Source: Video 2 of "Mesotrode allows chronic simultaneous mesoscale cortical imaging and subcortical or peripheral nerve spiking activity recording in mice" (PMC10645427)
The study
The authors implant fine tetrodes (four-wire electrodes) in deep brain areas of mice, keep a clear window over the whole dorsal cortex, and record single-neuron spikes together with wide-field calcium imaging and behaviour.

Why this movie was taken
It shows the three recordings side by side in an awake, head-fixed mouse on a wheel. Left: behaviour camera. Middle: traces, top to bottom, of the raw L-VTA electrode signal (VTA, ventral tegmental area, in the midbrain), the same signal filtered to show spikes, and cortical calcium signals labelled PTA (parietal association area, blue) and M1 (primary motor area, red). Right: calcium map of both hemispheres; the blue and red dots match the trace colours, so probably mark those sites. The imaging mice express GCaMP6s in cortical excitatory neurons; yellow is higher and dark blue lower signal, scale -0.05 to 0.05 (probably fractional fluorescence change). The time axis runs from 47.58 to 49.47 s; about 59 frames. No scale bar.

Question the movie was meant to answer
How do cortical calcium activity, L-VTA firing and the mouse's behaviour vary together over this short period?

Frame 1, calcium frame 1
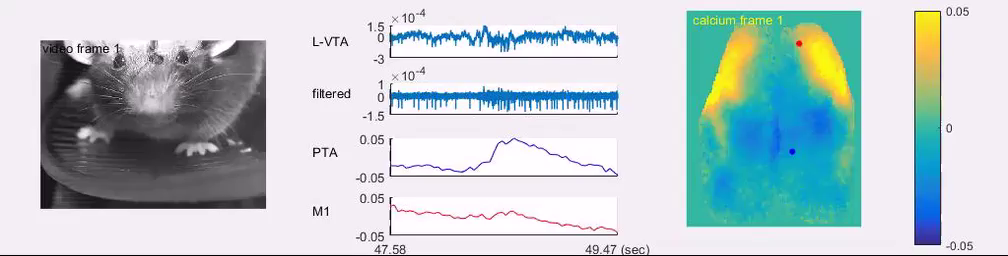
The system links midbrain, cortex and body in an awake mouse. VTA dopamine, GABA and glutamate neurons are known to send motivational and arousal-related signals to the forebrain, while the cortex plans movement and processes its sensory consequences. A tetrode picks up spikes from cells near its tip in L-VTA, without identifying their transmitter. Over the cortex, GCaMP6s reports calcium entering excitatory neurons as they fire; it decays over hundreds of milliseconds, so each map also carries recent activity. The experiment asks whether these signals and behaviour change together.

At the start, the mouse has its forepaws on the wheel, though one image cannot show whether it is moving. Anterolateral cortex is strongly active in both hemispheres, probably including frontal motor and orofacial areas, while central and parietal cortex lie below baseline. This near-symmetry suggests shared input or callosal coupling. The M1 site, on the medial edge of the active zone, starts above zero and PTA below it.

The plotted traces already span the whole window. L-VTA spikes sparsely at first (about 15 resolvable spikes per second); its filtered baseline thickens from about 48.33 s, and full-size spikes become frequent, near 28 per second, from about 48.48 s. PTA's steep calcium climb begins between the two, near 48.40 s. M1 mostly declines, with only a small bump. This timing alone cannot show which region drives which.

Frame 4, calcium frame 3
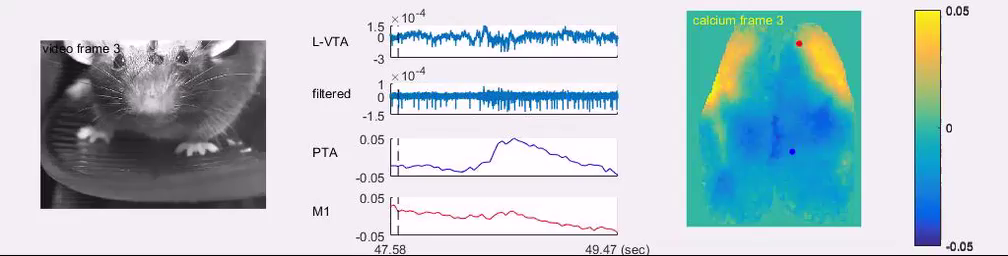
Excitatory neurons in anterolateral cortex are firing less than they were just before the movie began, and their calcium is being cleared. Over these two frames (about 65 ms), the active zone weakens and narrows in both hemispheres, and the M1 trace falls by roughly half before levelling off. Central cortex around the midline sinks a little further below baseline, while PTA stays nearly flat.

The shared decline fits the fading of a bilateral frontal event, through calcium extrusion and dye unbinding, probably with less common or callosal drive. GCaMP6s is usually slow to decay, so such a quick drop may also include a blood-volume change or a filtering effect at the start of the record.

The forepaws stay planted on the wheel, and L-VTA gives only sparse spikes, so neither an obvious movement nor a VTA burst accompanies the fall. This short stretch cannot exclude an earlier movement that triggered the frontal activity.

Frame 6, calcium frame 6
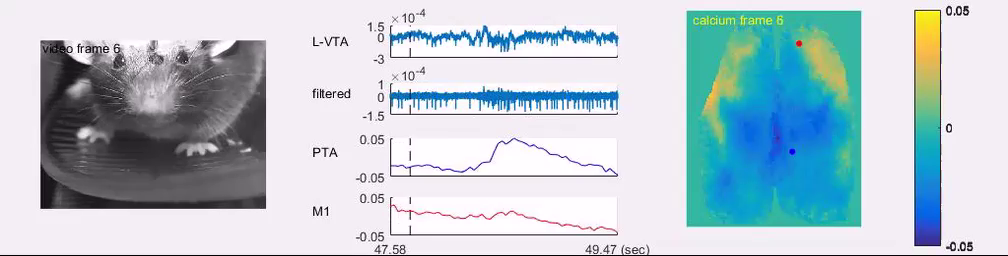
Anterolateral excitatory neurons are still winding down together in both hemispheres. Over about 100 ms their calcium signal falls steadily, to roughly half in the strongest right-hemisphere area, and the left zone breaks into weaker patches, with its lateral rim holding out longest. Drive to this network is probably waning, leaving calcium pumps and GCaMP6s unbinding to set the pace. The fall still looks fast for GCaMP6s, so a blood-volume change may contribute; because it continues past the opening frames, a start-of-record filter effect is less likely to be the whole cause.

The M1 site barely changes after its initial drop, so this site at the zone's medial edge does not represent the whole frontal event. PTA also stays nearly flat, slightly below baseline. The midline strip sinks further, but it overlies the sagittal sinus, so blood absorption could mimic neural quieting there.

L-VTA keeps firing sparsely and the forepaws stay planted, so the cortex changes without an obvious movement or VTA burst.

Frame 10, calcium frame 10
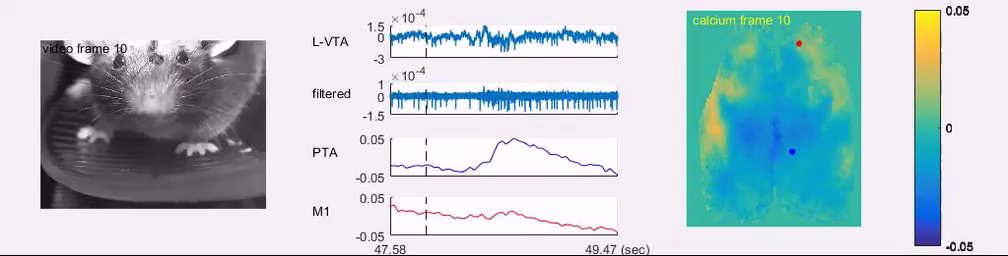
The frontal event is ending unevenly: right anterolateral cortex keeps quieting, while excitatory neurons along the left lateral margin stay active. Over about 130 ms the right zone fades to a thin, weak remnant. The left frontal patch also weakens, but the strongest left signal now lies farther back along the lateral edge. A fading GCaMP6s signal alone would not strengthen this more posterior patch, so it probably received fresh input. From its position it may be lateral somatosensory cortex serving the face or mouth, though no such movement is evident. The growing asymmetry argues against purely shared bilateral drive.

Central cortex remains below baseline but less deeply. The midline deepening in my last note eased within a frame, so it was probably fluctuation rather than progressive quieting.

PTA and M1 change little, L-VTA still spikes sparsely, and the forepaws stay planted. The lateral shift therefore occurs without an obvious forelimb movement or VTA burst.

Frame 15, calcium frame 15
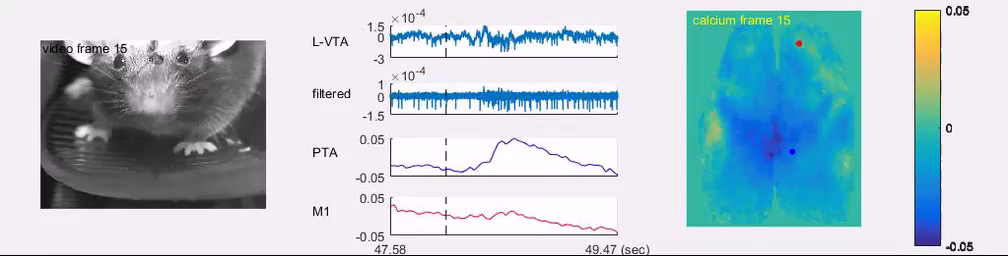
The mouse begins to whisk just before medial cortex moves into a deeper trough, as the frontal event's last traces fade. Its whiskers, still until about 47.95 s, change position on both sides at about 47.98 s; by the end of the interval the forepaws and wheel have also shifted together by less than a tenth of a paw's width. In other work, spontaneous whisking bouts come with such subtle body twitches, without walking, and mark a change in brain state (PMC13326863).

For about 100 ms, central cortex changes little; then, within roughly 65 ms, its signal falls sharply on both sides of the midline, reaching furthest into the left hemisphere and nearing the bottom of the scale. The posterior midline part probably includes retrosplenial cortex. Excitatory neurons there are probably receiving less drive or more local inhibition, perhaps as part of the state change. A drop this abrupt is fast for GCaMP6s, and brain movement or blood absorption over the sagittal sinus may exaggerate it, but its spread into the hemispheres argues against a purely sinus effect.

The left lateral patch shrinks and weakens, so any fresh input it received was brief. PTA and M1 dip only slightly, since both sites lie outside the deepest zone.

L-VTA still spikes sparsely, so no VTA burst accompanies the start of whisking.

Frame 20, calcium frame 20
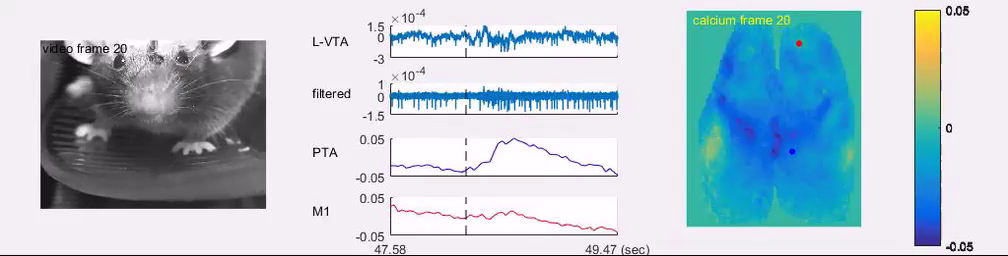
The trough is changing from a medial patch into a paired arc across both hemispheres while the mouse whisks. Excitatory neurons near the midline reach their lowest signal within about 65 ms, as the snout and chin also start to move, then partly recover. The low signal then stands out along bands running forward and outward from the centre, nearly mirror-symmetric though deeper on the left. Their sharp front edge probably follows the motor-somatosensory border, so limb and orofacial somatosensory areas may share reduced thalamic or callosal drive even though the face is moving. Vascular absorption could add to this, but less easily explains an areal pattern.

The right anterolateral remnant is now gone, ending the opening frontal event. The left lateral patch wavers but persists, with a weaker right counterpart, so my note calling its input brief was premature.

PTA bottoms out and has just turned upward. L-VTA fires only about two resolvable spikes in these 165 ms, so whisking is under way and PTA has turned before any denser firing, although GCaMP6s timing is coarse. M1 changes little. The forepaws stay on the wheel, drifting only slightly with it.

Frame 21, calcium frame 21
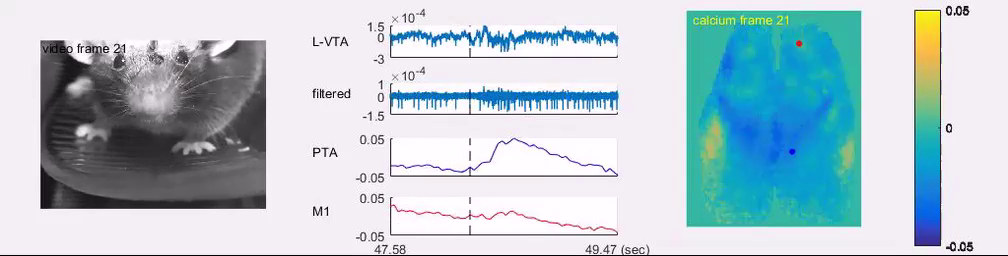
A pulse-like brightening briefly lifts both hemispheres, while lateral cortex remains active on both sides. In one frame (about 33 ms), the deepest medial and left-hemisphere signals rise to moderately below baseline and frontal and posterior cortex rise too, although the paired arc persists. Similar map-wide swings have recurred about 11 times per second since before the whiskers moved, at a rate within the awake mouse's heart-rate range. This lift comes on that beat, so heartbeat-driven blood volume is its most likely main cause, rather than excitatory neurons leaving the trough together.

The left lateral patch brightens no more than the rest of the map, but its right counterpart gains about twice as much. This probably reflects continuing bilateral input to lateral sensory cortex. Face somatosensory cortex is plausible while the mouse whisks, though the far-lateral, fairly posterior position makes auditory cortex a possibility too.

PTA sits on a small bump that its trace partly reverses before the steep climb, so my note placing its upturn ahead of dense VTA firing needs caution. L-VTA is still sparse, M1 is nearly flat, and whisking continues with the forepaws on the wheel.

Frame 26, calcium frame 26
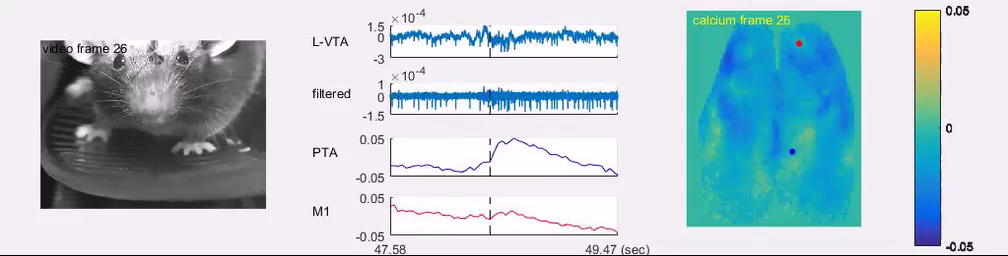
Excitatory neurons in posterior parietal cortex are starting a new activation, about 0.4 s after the mouse began whisking and just as the L-VTA recording becomes busier. A focal rise first appears in the right hemisphere, just front-lateral to the PTA site. Within one frame (about 33 ms) it becomes a curved band reaching back and medially, with weaker signal in left posteromedial cortex, probably including retrosplenial or medial visual areas. This could be local and callosal spread, or shared input arriving at slightly different times.

PTA has risen onto a shelf and now begins its steep climb. The filtered L-VTA baseline thickens about two to three frames earlier, but full-size spikes are not yet more frequent. The thickening may mean small spikes from additional units, or muscle or motion noise in a moving animal; because the whiskers had already been moving for about 0.35 s, whisking alone does not explain its start. GCaMP6s also lags spikes, so the order does not show that VTA drives cortex.

The medial and left trough deepens again before easing, and the lateral patches fade. M1 stays nearly flat. Whisking continues while the forepaws hold their position, so the onset comes during facial movement but without an obvious new limb movement.

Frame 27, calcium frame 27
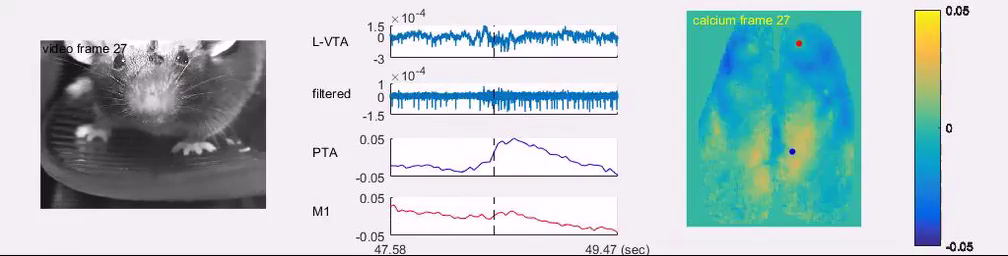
Excitatory neurons in posterior parietal and posteromedial cortex are now being recruited together in both hemispheres. Within one frame (about 33 ms), the weak right-hemisphere band fills into a broad active zone around the PTA site, and a near-mirror zone with its own hot spots appears on the left. So abrupt a rise fits many neurons firing nearly synchronously, and it is too fast for blood flow alone. Shared thalamic or arousal-related input is likely, but callosal transfer takes only milliseconds, so right-to-left spread remains possible. The strip between the zones stays low, as expected where sagittal sinus blood covers cortex.

PTA climbs steeply, while M1 rises only slightly and anterolateral cortex stays below baseline, so this is a regional activation rather than a whole-cortex one. In other mice, stimulating a posterior region near the midline, close to parietal association cortex, evokes rhythmic whisking on both sides (PMC5798595). This mouse was already whisking, so the activation did not start the bout; it could modulate it or reflect feedback or arousal.

The filtered L-VTA baseline remains thick with only small to mid-sized spikes, which fits coupling but not causation. The forepaws keep their position on the wheel.

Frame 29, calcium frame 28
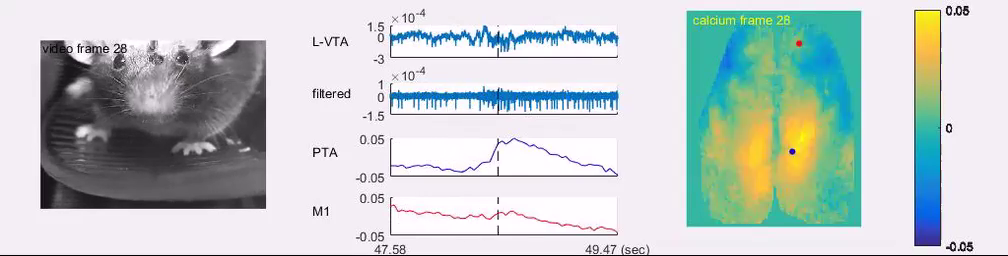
Excitatory neurons in posterior parietal and posteromedial cortex are now strongly active in both hemispheres, as the recruitment seen a frame earlier quickly intensifies. Within about 33 ms, separate hot spots merge into two near-mirror columns. The right column approaches the top of the scale just front-lateral to the PTA site, where the focal rise first appeared, and the left nearly matches it. Callosal and local recurrent excitation probably reinforce a shared input, while GCaMP6s, which rises over tens of milliseconds or more, is still reporting spikes already fired.

Activity also extends forward through medial cortex, and M1 rises slightly, so the event is broader than my last note implied; anterolateral cortex still stays below baseline. Part of this map-wide lift may be blood pulsation, but the parietal gain is far larger than those swings. The midline strip climbs to about zero, perhaps from light scattered by its active neighbours.

PTA nears the end of its steepest climb while the filtered L-VTA baseline stays thick. The mouse keeps whisking, with no obvious change in forepaw posture.

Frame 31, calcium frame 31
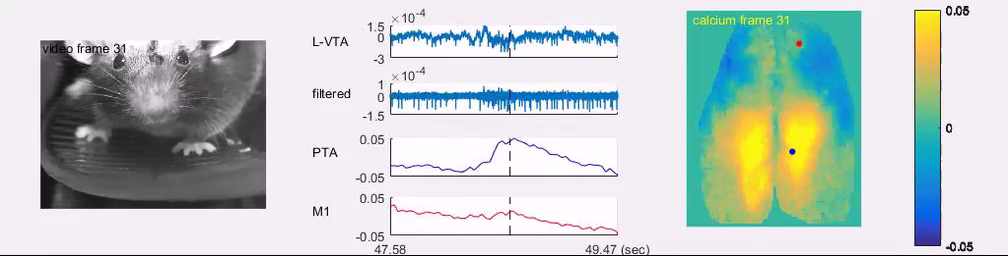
Excitatory neurons in posterior parietal and posteromedial cortex are approaching their calcium peak in both hemispheres. Over about 100 ms, the paired columns strengthen until their cores reach the top of the scale, hiding any further rise there. The left column extends farther back, probably into retrosplenial or medial visual cortex. PTA climbs only slightly after a brief dip, so the fast recruitment is over; continued firing and slow GCaMP6s kinetics probably carry the final rise.

Anterolateral cortex meanwhile sinks further below baseline, then levels off, while the lateral patches and weak forward medial activity recede. The broadening in my last note was therefore largely transient. Reduced frontal drive or recruited inhibition could explain this split, which a uniform signal shift cannot. M1 shares PTA's small dip and recovery, probably a beat of the map-wide blood pulsation.

Full-size L-VTA spikes now become frequent, after PTA's steep climb rather than before it. The whiskers keep moving and shift to a new position at the end of the interval, and the snout and chin move too, so the peak coincides with midbrain firing and ongoing facial movement while the forepaws keep their place.

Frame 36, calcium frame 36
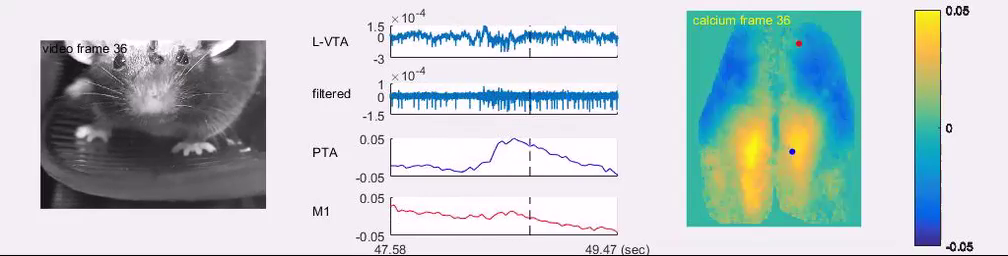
Excitatory neurons in posterior parietal and posteromedial cortex pass their calcium peak and begin winding down in both hemispheres. Their active columns are broadest about one frame (roughly 30 ms) into this 160 ms interval, then narrow. PTA falls more slowly than it rose, as expected if synchronous firing wanes while calcium clearance and slow GCaMP6s unbinding prolong the signal. The right column loses its strongest core first and the left keeps a small one, so local firing or input probably lasts slightly longer on the left.

Anterolateral cortex sinks further on both sides, so the levelling in my last note was only a pause. M1 also slips off its small bump to just below zero. Withdrawn frontal drive or inhibition could explain this, but a shared decline may include rising blood volume.

L-VTA spikes remain denser than at the start while PTA falls, so cortical calcium does not simply follow midbrain spike rate. A slow negative swing in the raw L-VTA signal ends near PTA's peak; it could be a field potential or a motion artefact, since the mouse is whisking and moving its snout. The whiskers stay near their new position and the forepaws keep their place, so the parietal signal turns down while facial movement goes on.

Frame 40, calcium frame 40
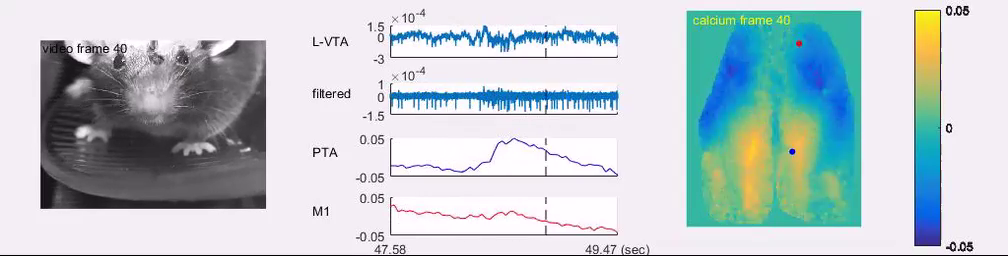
Posterior parietal and posteromedial excitatory neurons are now clearing calcium in both hemispheres. For about one frame (33 ms) the paired columns slightly regain strength and PTA pauses; the frontal lows ease at the same moment, so this pause is probably a beat of the map-wide, roughly 11-per-second blood pulsation rather than renewed parietal firing. The columns then fade over roughly 100 ms while keeping their shape, with the left core outlasting the right. PTA's decline is gradual enough for GCaMP6s decay with little new spiking, so active silencing is not required.

Anterolateral neurons continue the other way: small, near-mirror foci in both hemispheres approach the bottom of the scale, and M1 slips further below zero. This matched pattern suggests shared loss of thalamic or callosal drive, or local inhibition, though rising blood volume could deepen it.

L-VTA still fires discrete, frequent spikes, but the thicker filtered baseline ended near PTA's peak. That transient component, whether extra units or artefact, follows the parietal event more closely than the sustained spiking does. The snout, chin and whiskers keep moving while the forepaws hold their position, so facial movement alone does not keep the baseline thick.

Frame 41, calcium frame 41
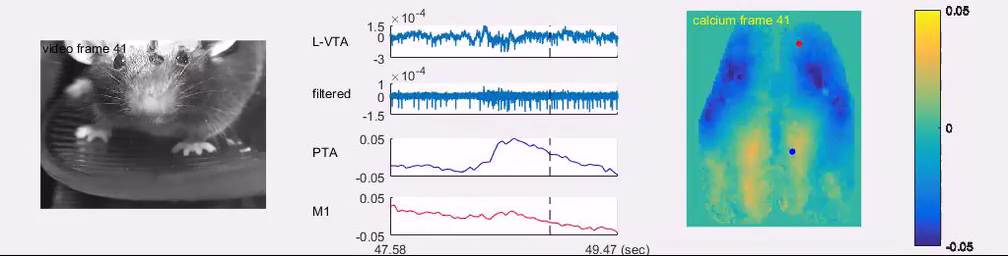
Both hemispheres lose signal together in a single frame (about 33 ms), on top of the slow end of the parietal event. The parietal and posteromedial columns narrow and dim, with the left core still outlasting the right. The anterolateral foci deepen and widen toward the bottom of the scale, and new low patches appear behind them along both lateral margins, probably in face or mouth somatosensory cortex.

Because active and quiet regions fall at once, and the fall runs from a crest to a trough of the map-wide pulsation of about 11 beats per second, heartbeat-driven blood volume probably supplies much of it. Calcium clearance in recently active parietal cortex and continued loss of drive or added inhibition in frontal cortex could supply the rest. The near-mirror frontal pattern still suggests some regional change, although a uniform drop would also expose areas that were already low.

PTA and M1 both continue downward while L-VTA still spikes frequently. Whisking continues and the forepaws stay still, so neither a pause in midbrain firing nor a new limb movement marks this drop.

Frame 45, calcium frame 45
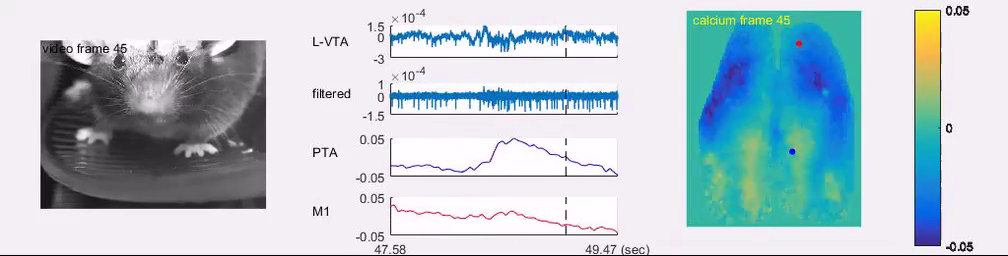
Parietal and posteromedial excitatory neurons are nearing the end of their shared calcium event, while frontal and lateral cortex stay suppressed. For about 33 ms the paired columns hold and the anterolateral lows ease slightly; the columns then fade over roughly 100 ms. PTA shows the same short plateau before falling, so calcium clearance continues slowly beneath the faster, pulse-like swings.

The left parietal core loses most of its lead over the right, suggesting that its residual firing has waned and calcium clearance with GCaMP6s unbinding now dominates.

The left anterolateral and lateral lows deepen again and join into one oblique band, while the right stays patchier. Decay alone would not deepen these areas; uneven loss of input, local inhibition or rising blood volume could. M1 drifts slightly lower.

L-VTA still spikes frequently, so sustained midbrain firing is not enough to keep parietal cortex active. The mouse keeps whisking, and at the end of the interval its forepaws shift slightly with the wheel, as they did soon after whisking began. The raw L-VTA voltage swings upward at about the same time, which could be a field potential or a motion artefact. Unlike the first shift, this one comes as the parietal signal fades, so such a twitch does not by itself bring parietal activation.

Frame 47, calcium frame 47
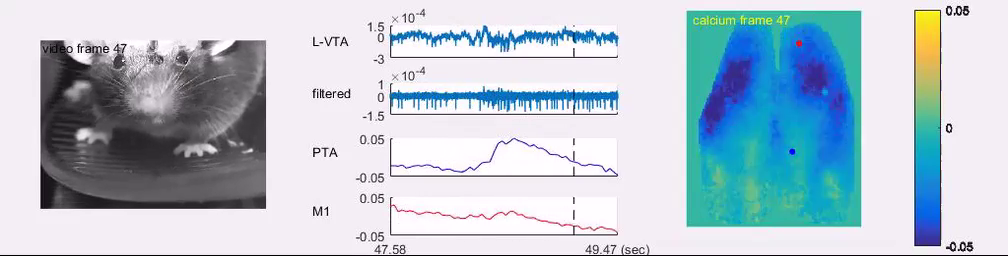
The parietal event has now essentially ended, while anterolateral cortex sinks into its deepest trough on both sides. Over about 65 ms, mostly in the first frame, the paired columns fade to near baseline and PTA slips just below zero, as expected when little new spiking opposes calcium clearance. A faint left core still outlasts the right.

Meanwhile the frontal lows spread into large blocks at the bottom of the scale, which hides any further fall. The right frontal block nearly catches up with the left, so the left-sided bias in my last note was partly a timing difference. Matched deepening fits shared loss of thalamic or callosal drive, or local inhibition. These areas overlap the zone active about 1.5 s ago, and in other work blood volume peaks roughly 1–2 s after activity, so delayed absorption is a serious alternative.

M1 barely changes and L-VTA keeps firing. Whisking and small snout and chin movements continue, and the forepaws remain slightly displaced with the wheel, so the mouse is still active while cortical signal declines; facial movement is not enough to sustain the parietal response.

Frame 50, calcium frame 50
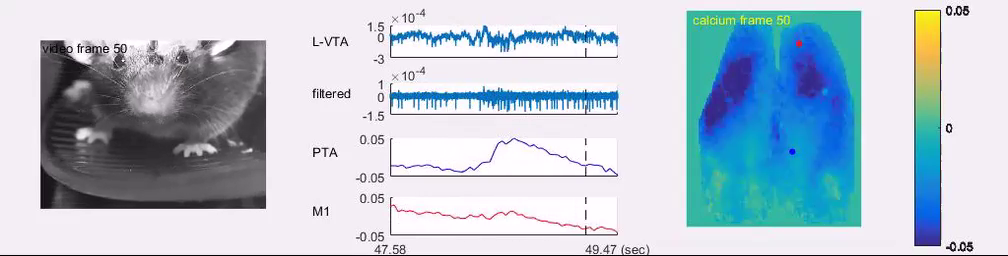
Excitatory neurons across both hemispheres are settling into a shared low state after the parietal event, with a brief common fluctuation on the way. The anterolateral lows first ease while posterior cortex lifts slightly; over the next two frames (about 65 ms), the frontal lows deepen again and the parietal columns fade further. This quick reversal keeps the beat of the map-wide swing seen since the start, about 11 per second, so pulsatile blood volume probably rides on the slow decline. Delayed blood absorption, waning drive or both could hold the frontal baseline down.

The left frontal and lateral lows end larger than the right, so the left bias I attributed partly to timing has returned. Left and right drive may differ, although the bottom of the scale hides true depth.

PTA levels off below zero and M1 stays low, so calcium clearance at PTA has slowed or is balanced by weak residual firing. L-VTA still spikes frequently. The mouse goes on whisking, with its whiskers changing position from frame to frame, while the forepaws stay on the wheel, so both midbrain firing and facial movement outlast the parietal event.

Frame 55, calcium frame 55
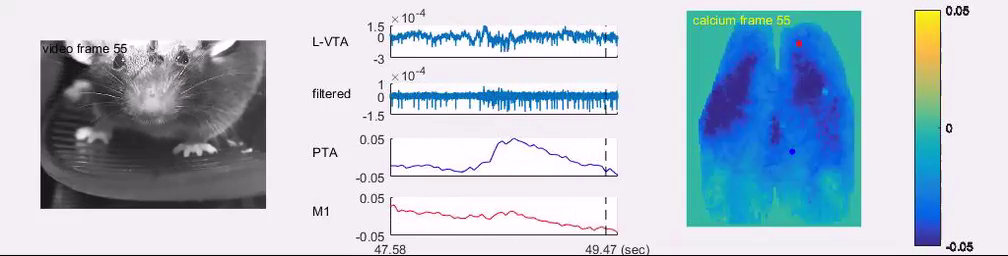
Excitatory neurons across the dorsal cortex end this interval in a deeper, wider low state, reached through repeated small swings. The frontal lows ease for one frame (about 33 ms), deepen in the next, partly ease again, then spread. The left band thickens backward, and new low patches appear in right lateral cortex, probably somatosensory, so the left bias shrinks. Weak posterolateral signals, probably in visual cortex, also fade, and PTA drops from its plateau into a small dip.

These swings are shared across both hemispheres and repeat about 11 times per second, as they did before the mouse moved, so heartbeat-driven blood pulsation is their likeliest cause. Beneath them, the decline could reflect waning common drive or delayed blood absorption. The central midline low returns over the sagittal sinus, where absorption is especially likely.

M1 stays low and L-VTA still spikes frequently, so ongoing midbrain firing does not predict cortical recovery here. Whisking and chin movement continue with the forepaws in place, so facial movement does not predict it either.

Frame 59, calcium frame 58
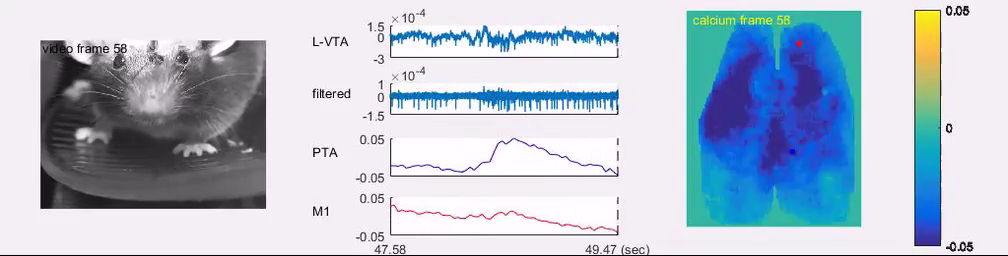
Excitatory neurons across the dorsal cortex end the recording with a sudden, widespread loss of calcium signal. Over the first two frames (about 65 ms), the frontal lows shrink slightly, mainly on the right, while the midline low lengthens backward and PTA briefly rebounds, then falls. In the last frame (about 33 ms), the frontal lows expand, right lateral cortex darkens again, and the midline low widens to the PTA site. PTA and M1 both reach their lowest values, whereas posterolateral, probably visual, cortex stays nearer baseline.

The midline low now spreads into probable retrosplenial and medial parietal cortex, so sinus absorption, which I favoured last time, cannot be the whole cause. Shared loss of thalamic or arousal-related drive is possible, but pulsatile blood volume or an end-of-record filter effect could contribute to so abrupt a step.

L-VTA keeps spiking, the whiskers still move and the forepaws stay in place. Across the movie, whisking began about 0.4 s before the parietal climb, the L-VTA baseline thickened just before it, and full-size spikes became frequent just after it began; both whisking and spiking outlasted it. Their coupling to parietal cortex therefore looks transient and remains correlational.

